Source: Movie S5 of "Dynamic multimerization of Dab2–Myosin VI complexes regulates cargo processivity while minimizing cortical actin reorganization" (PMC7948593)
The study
The authors use purified proteins to test how the myosin-interacting region (MIR) of Dab2, an adaptor that links myosin VI to clathrin-coated vesicles, affects the motor's movement on actin and the organization of actin networks.

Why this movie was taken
It is one condition of an actin remodeling assay on a minimal actin cortex. There are no cells. Biotinylated actin filaments labeled with Alexa-647 phalloidin (shown in grey; the only signal displayed) are anchored through neutravidin to a supported lipid bilayer on glass. According to the supplement, full-length human myosin VI (200 nM) is present with Dab2 MIR (2 µM) and 2 mM ATP; motor and adaptor are not visible. The main text instead cites Movies S4 and S5 alongside truncated myosin VI dimer and monomer, so the condition is not fully certain. Single panel, epifluorescence, 100× objective, 1 frame per second for 5 min per the methods. No clock or scale bar; pixel size not stated.

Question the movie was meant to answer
Does the actin network on the bilayer change its organization over time with this motor and adaptor present, and if so how, where and how much?

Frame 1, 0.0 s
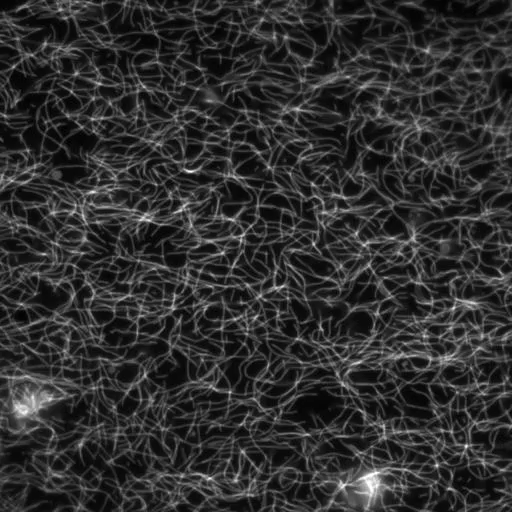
This minimal cortex is a thin sheet of actin filaments tethered through biotin and neutravidin to a lipid bilayer. Because anchors in a fluid bilayer can usually drift, the filaments should be able to slide and turn in the membrane plane. Phalloidin stabilizes them, so any reorganization should come mainly from transport, bending or breakage rather than turnover. Myosin VI, unseen here, uses ATP to walk toward pointed ends, opposite to most myosins. In other work, the full-length motor folds into an autoinhibited state. How far Dab2 relieves it is disputed: some find that Dab2 disrupts the folding (PMC9342898) and promotes dimers (reviewed in PMC8908270), others that it cannot bind the folded motor and barely raises its ATPase (PMC10593786). A motor complex holding two filaments could slide them and gather them into bundles or asters; a single-headed motor should do so poorly unless the adaptor joins several. The movie tests whether such coupling occurs, although the exact motor construct is uncertain.

At present the cortex is largely a disordered mesh: individual curved filaments cross in many directions around small actin-free gaps, with only short, loosely parallel runs. Most brighter points are probably simple overlaps. Two dense clumps with radiating filaments already stand out, hazy as if rising above the membrane plane. They could be early motor-driven asters or aggregates from preparation; one frame cannot tell.

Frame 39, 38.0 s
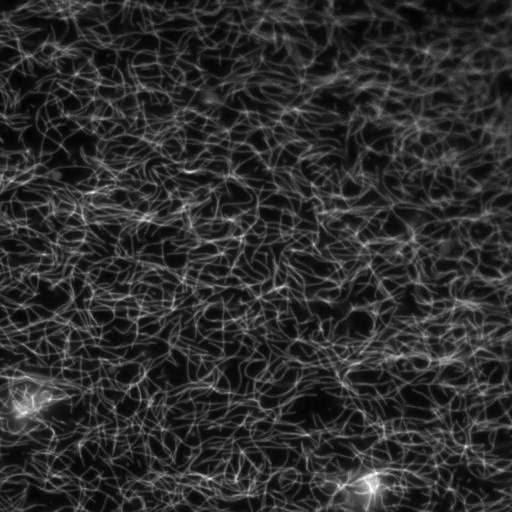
The actin cortex holds its architecture over these 38 s, with no sign of large-scale motor-driven remodeling. The same filaments, crossings and actin-free gaps can be recognized throughout, and neither dense clump visibly grows or draws in its neighbours. Individual filaments make at most small local shifts, such as a slight flattening of one bright, curved segment, which thermal bending could explain as easily as motor pulling. The late blurring on one side of the field and sharpening on the other is a focus change, not loss or bundling of actin.

In other assays, myosin VI walks at roughly 0.1–0.3 µm/s, so sustained sliding should have shown by now. Probably few motor complexes yet pull productively on two filaments, or opposing pulls cancel in this mixed-polarity mesh. Entanglement and multiple neutravidin anchors could also hold filaments far more firmly than I first suggested. The clumps now look more like structures present before recording than asters assembling during it, though a slow start remains possible.

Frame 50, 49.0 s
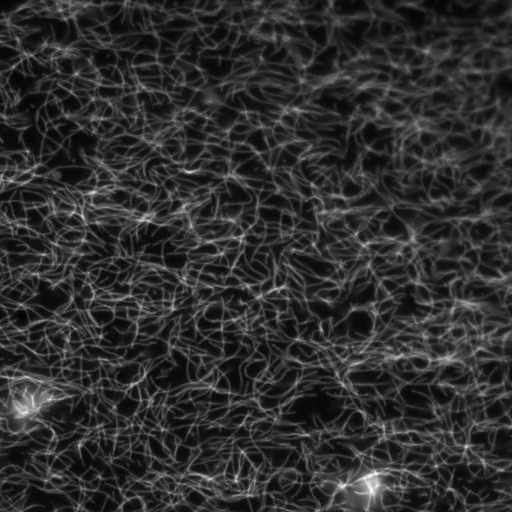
The cortex remains mechanically stable: over these 11 s the actin filaments keep their neighbours and crossings, the actin-free gaps neither widen nor close, and neither dense clump visibly recruits filaments. Short segments wiggle or shift slightly between fixed crossings, most clearly in the mesh above the clump at the edge of the field. These shifts show no shared direction and do not build into sliding, so thermal bending between anchor points is enough to explain them, though weak motor tugging is not excluded. Continued defocus on the far side hides fine movement there.

At the walking speeds cited earlier, an unopposed motor would cover about 1–3 µm in this time, so the lack of net transport suggests that any force is too sparse, too evenly opposed or too strongly resisted by the anchors. Motors could still be walking along single filaments, since that would leave the actin unmoved and be invisible here.

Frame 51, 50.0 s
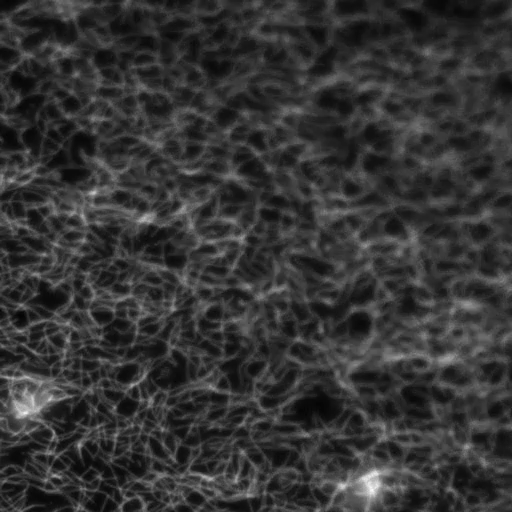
The actin cortex did not visibly reorganize in this second. Filaments across most of the field seem to merge into fewer, thicker strands, but this is a sudden loss of focus, not bundling: the round actin-free gap, the larger gap below it and the main crossings stay in place, and filaments on the side that remains in focus are still thin, separate and similarly arranged. Real bundling would draw filaments together and widen the spaces between them, and no such inward movement is seen.

The speed also argues against a motor response. At the walking speeds cited earlier, myosin VI would move only about 0.1–0.3 µm in one second, far too little to coarsen a mesh this wide all at once. Both dense clumps hold their positions without visibly recruiting filaments. Small sliding or bending in the blurred region can't be judged here, so the interval neither strengthens nor weakens the case for weak motor pulling.

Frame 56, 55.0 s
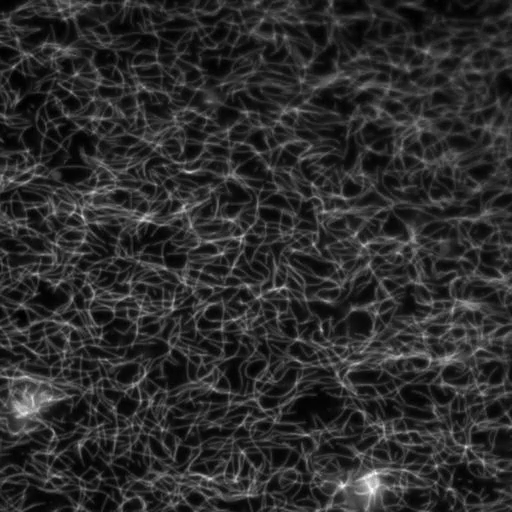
The actin cortex still shows no clear remodeling. When focus returns in the last second, the apparent thick strands resolve into thin, separate, crossing filaments, confirming that they were not bundles: motors could not have undone bundling across such a wide area within a second. The round actin-free gap, the larger gap below it and the band of roughly parallel filaments between them keep their places, so filaments hidden by the blur were not drawn together or carried far.

Several small star-like junctions are now clear, including one up and to the side of the clump at the lower edge. That junction was already a blurred bright spot at the start of the interval, so it did not form here; it could be a chance crossing or a site where motors hold filaments together. Both dense clumps stay in place without visibly recruiting neighbours. Anchoring and entanglement, or sparse and opposed pulling, probably still prevent net transport, but slight sliding during the blur can't be excluded.

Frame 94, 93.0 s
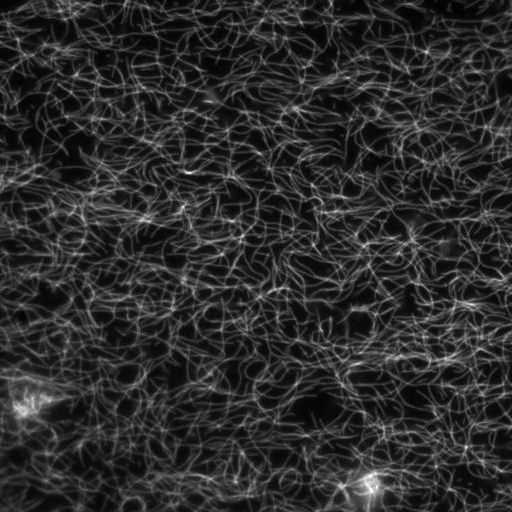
The actin cortex again keeps its architecture, now for 38 s more. The round gap, the larger gap below it, the band of roughly parallel filaments and the main crossings all persist, and the star-like junctions stay put without gathering more arms. At the walking speeds cited earlier, an unopposed motor could cover about 4–11 µm in this time, so the absence of directed sliding now argues more strongly against productive coupling between filaments, or for anchors that resist it.

Small changes are local: a short stretch of actin on the upper rim of the round gap looks brighter and thicker in the last frames, probably because filaments there shifted into overlap. Thermal motion or a brief motor tug could each do this, and no neighbours follow. Focus has moved across the tilted field, so the hazier mesh around the clump at the side edge does not mean actin was lost. Neither clump visibly recruits filaments.

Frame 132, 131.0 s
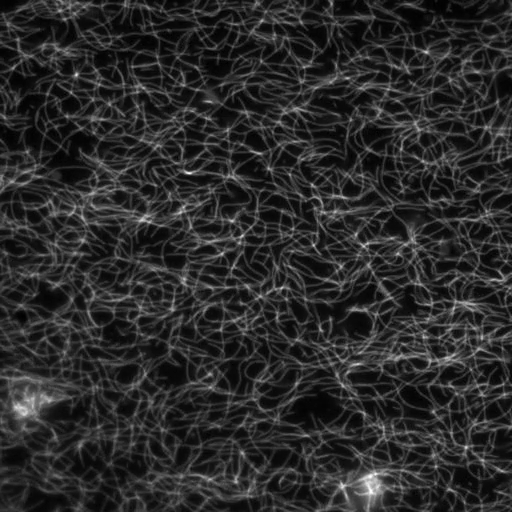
The actin cortex still shows no net remodeling: the main crossings, both gaps and the band of roughly parallel filaments between them keep their places. More than two minutes in, a slow start to collective sliding is becoming a weaker explanation than firm anchoring or pulling that is sparse or balanced. The cortex is not rigid, though. Filaments on the upper rim of the round gap repeatedly change shape and brightness. On the gap's open side, a faint filament that stood almost straight at 93 s bends outward by about 113 s, swings partly back by 123 s and bends out again by the end, while its lower end stays put in the mesh. It behaves like a strand held at one end. The thickening I noted on the rim was therefore probably part of the same kind of fluctuation rather than the start of a lasting bundle.

Filaments bordering a gap have fewer neighbours to hold them, so loose ends and stretches between anchors probably move most freely there. Swinging back and forth is what thermal motion should produce, but brief motor tugs that slip before moving neighbours remain possible. A short strand beside the rim looks straighter and more distinct at the end, but nothing around it follows. Neither dense clump nor the star-like junctions visibly gather more filaments, so aster growth is still unsupported.

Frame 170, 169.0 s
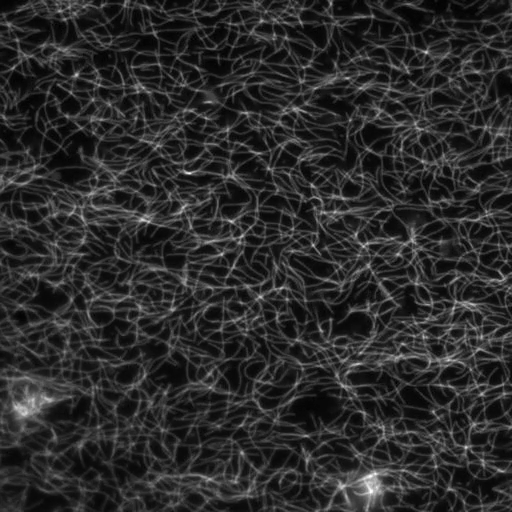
The actin cortex still has not remodeled: through another 38 s the central mesh keeps nearly every crossing and loop, and a short strand with a visible free end beside the round gap stays in place. That weighs against entanglement alone, since a short filament should slip out of a tangle more easily than a long one. Several neutravidin anchors per filament, poorly mobile in the bilayer, or a lack of motors bridging filaments now seem likelier, though the frames cannot separate these.

Two local changes stand out. At the round gap, the faint strand that had been swinging on the open side disappears by about 139 s and does not return in this interval, so it probably lay down among its neighbours, left the focal plane or detached. The rim's bright, thick stretch also thins toward the end, supporting loose overlap rather than a lasting bundle. Above and to the side of the lower-edge clump, a Y-shaped crossing brightens by about 40% between 130 and 165 s as its arms come to overlap more. A motor drawing filaments together is one explanation, chance overlap of loose stretches another, and the filaments farther out do not follow. Both dense clumps keep their size. Myosin VI could still be walking along fixed filaments unseen, so a static network does not mean inactive motors.

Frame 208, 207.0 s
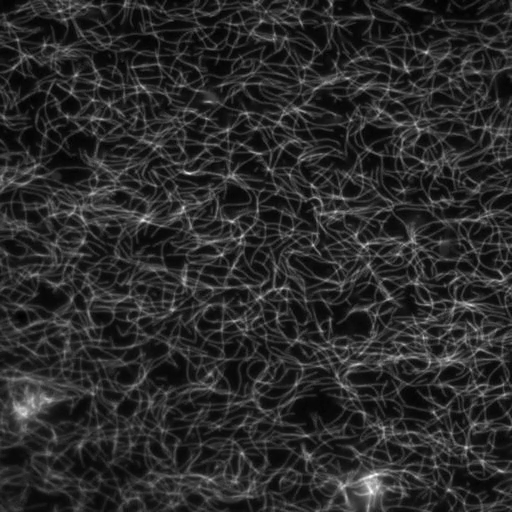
The actin cortex still undergoes no net remodeling, but the central mesh shows one small local rearrangement. Just beneath a star-like junction, a short filament hangs into a small actin-free gap, held at the junction and free at its other end. Between about 175 and 190 s the free end swings to the edge of the gap and stays there, leaving the middle clear. The curved filament on the other side of the gap and the junction above it stay in place, so this is neither a tear nor an aster drawing in its surroundings. Release of a weak tether near the free end could explain it; a motor briefly pulling the filament against another is also possible.

A second change is the nearest thing yet to gathering. The Y-shaped crossing above the lower-edge clump flickers in brightness and, from about 198 s, its arms come together into a compact bright node. Only the arms that already met there take part; the surrounding filaments and their overall density stay the same. Loose arms fluctuating into overlap could do this, and so could a few motors bridging them for a while. The round gap's upper rim keeps fluctuating, and both dense clumps hold their positions without clear recruitment. After almost three and a half minutes, any motor-driven work on the network remains too local to distinguish from thermal motion.

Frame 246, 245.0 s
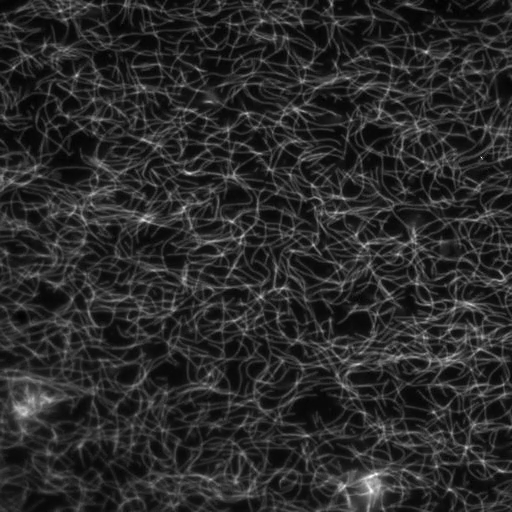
The actin cortex still holds together without net remodeling: both gaps, the band of roughly parallel filaments and the main crossings keep their places through another 38 s. The clearest local change is a loosening. The compact node above and to the side of the lower-edge clump stays bright until about 220 s, then its arms separate and its peak brightness falls by about a quarter by 245 s, back to roughly the level it had as an open Y-shaped crossing. Actin around it keeps the same brightness, so this is not bleaching or a focus change.

The gathering was therefore reversible and lasted on the order of a minute. A motor-built aster should keep its filaments and draw in more, and this node did neither. Loose arms drifting into and out of overlap can explain it. A few motors that held the arms and then let go are also possible, but nothing here shows them. The short, bright, curved segment in the central mesh stays bright, and the gap beneath the central star-like junction stays clear with its filament lying at the edge. Neither dense clump visibly recruits neighbours. After four minutes, firm anchoring or too few motors bridging filaments remains the likeliest explanation.

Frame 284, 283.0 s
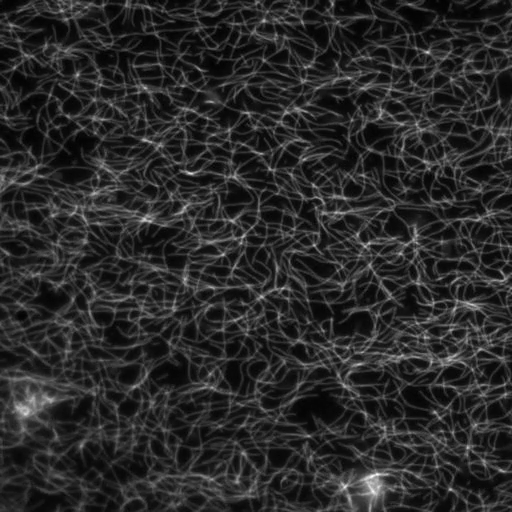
The actin cortex nears the end of the recording without net remodeling. Over these 38 s the central mesh keeps its crossings, loops and most free filament ends, and the gap beneath its star-like junction stays open without growing. The short, bright, curved segment beside that junction keeps its brightness and shape.

The round gap's upper rim is again the moving site. Its curved edge stays in place, but a loose filament end lying along it peels away: it points outward around 255 s and, by 275–283 s, stretches sideways from the rim, so the top of the gap looks straighter and forked. The filaments around it stay put. A free end pivoting about a held stretch needs only thermal motion, though weak motor tugs remain possible. Neither dense clump visibly draws in neighbours.

Across nearly five minutes, this motor and adaptor mixture produces no lasting bundling, aster growth or contraction here. Poor coupling between filaments, too few engaged motors or overly firm anchoring could each explain that. Since the motors are unseen, this stability does not show that they are inactive, and a comparison with other conditions is needed to separate these causes.

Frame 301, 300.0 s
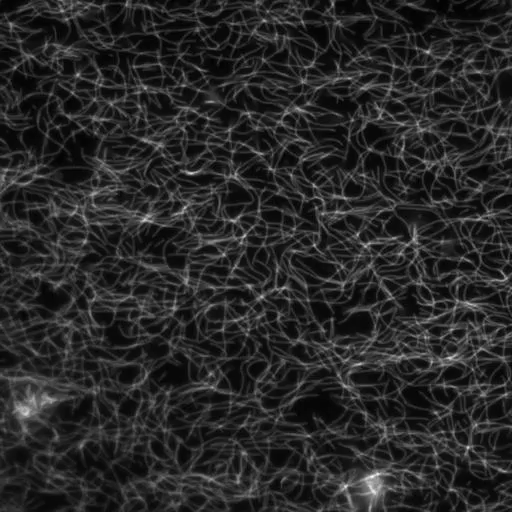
The actin cortex ends the recording without net remodeling: over these last 17 s, its main crossings, both gaps and the band of roughly parallel filaments between them stay in place. The loose filament end on the round gap's upper rim flicks between bowed and straight every few seconds, while the curved edge beneath it stays fixed. Motion that fast and reversible, with one part held and the other free, is what a partly tethered filament should do under thermal forces, though brief motor tugs could add to it. The short, bright segment beside the central star-like junction keeps its brightness and does not lengthen. Neither dense clump visibly gains filaments.

Over five minutes, then, I see local flexing, a few small rearrangements and one node that gathered and came apart, but no progressive bundling, aster growth or contraction. If the motor is active, it probably walks along single filaments or pulls too weakly, or in too many opposing directions, to overcome the anchors. In the paper's Movie S4, a truncated myosin VI dimer does gather actin on a bilayer into asters, so this kind of cortex can be remodeled. If anchoring was the same in both, weak coupling between filaments becomes likelier here than anchors too firm to move. An inactive motor can't be excluded without a no-motor control.

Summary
This minimal cortex is a mesh of phalloidin-stabilized actin filaments tethered to a lipid bilayer. ATP-driven myosin VI, unseen here, could slide or bundle filaments only if motor complexes bridged them and overcame the anchors. Whether Dab2 can open the motor's folded tail is disputed: one study finds that it does (PMC9342898), another that it cannot bind the folded motor (PMC10593786).

From 0 to 300 s the mesh kept its main crossings, gaps and two dense clumps, with no progressive bundling, aster growth or contraction. The apparent coarsening at 50 s was focus loss; thin filaments reappeared at 55 s. Changes stayed local. Filaments on the round gap's upper rim thickened around 80–150 s, then thinned and kept flexing, and a faint strand on the gap's open side swung about and was gone by about 139 s. A filament beneath a central star-like junction swung aside at about 175–190 s. A Y-shaped crossing above the lower-edge clump brightened from about 130 s, became a compact node at about 200–220 s and came apart by 245 s. Thermal motion of partly held filaments probably explains most of this; weak motor tugs remain possible.

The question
The actin network does not detectably change its large-scale organization. From 60 to 300 s the image pattern stays correlated at 0.93. In the paper's Movie S4, where a truncated myosin VI dimer gathers actin into asters, the same measure falls to 0.32. Only about 0.5% of this field changes strongly in local brightness, against about 56% there. Comparing 64, 131, 207 and 300 s shows the stability best; the blurred frames at 50–54 s should not be read as bundling.

The movie answers clearly that this field does not remodel strongly, but only partly what the motor and adaptor do. Movie S4 shows that a bilayer-bound cortex can be reorganized by myosin VI, so if anchoring was the same, weak coupling between filaments is a better explanation than firm anchors alone. Motors are invisible, there is no motor-free control, and remodeling before recording cannot be excluded. The construct also matters: an autoinhibited or weakly dimerized full-length motor with Dab2, or a single-headed motor, could each leave the network this quiet.

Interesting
First, filaments around the round gap move as if held at one end: the faint strand swings back and forth before it disappears, and a loose end on the rim flicks within seconds while the curved edge stays fixed. I am confident of the motion, but not its cause. Comparing fluctuations with ATP, without ATP and without motor, at several biotin densities, would separate thermal from motor-driven bending.

Second, the filament beneath the central star-like junction swings aside and stays there, unlike the reversible rim. A tether may have released, or a motor may have moved it to a new stable position. Confidence is high for the change and low for the mechanism. Labeled motor and neutravidin, imaged with stable focus, could show which event occurs there.

Third, the Y-shaped crossing gathers and disperses within about two minutes, while the dense clumps neither grow nor recruit filaments. The node may be a chance overlap, or a few motors may have briefly bridged its arms; a failed aster is my guess only. The clumps are probably preparation aggregates, though asters formed before recording remain possible. Imaging labeled motor at such nodes would test the first, and polarity-marked filaments recorded before and during motor addition would test the second, since asters should show ordered polarity.

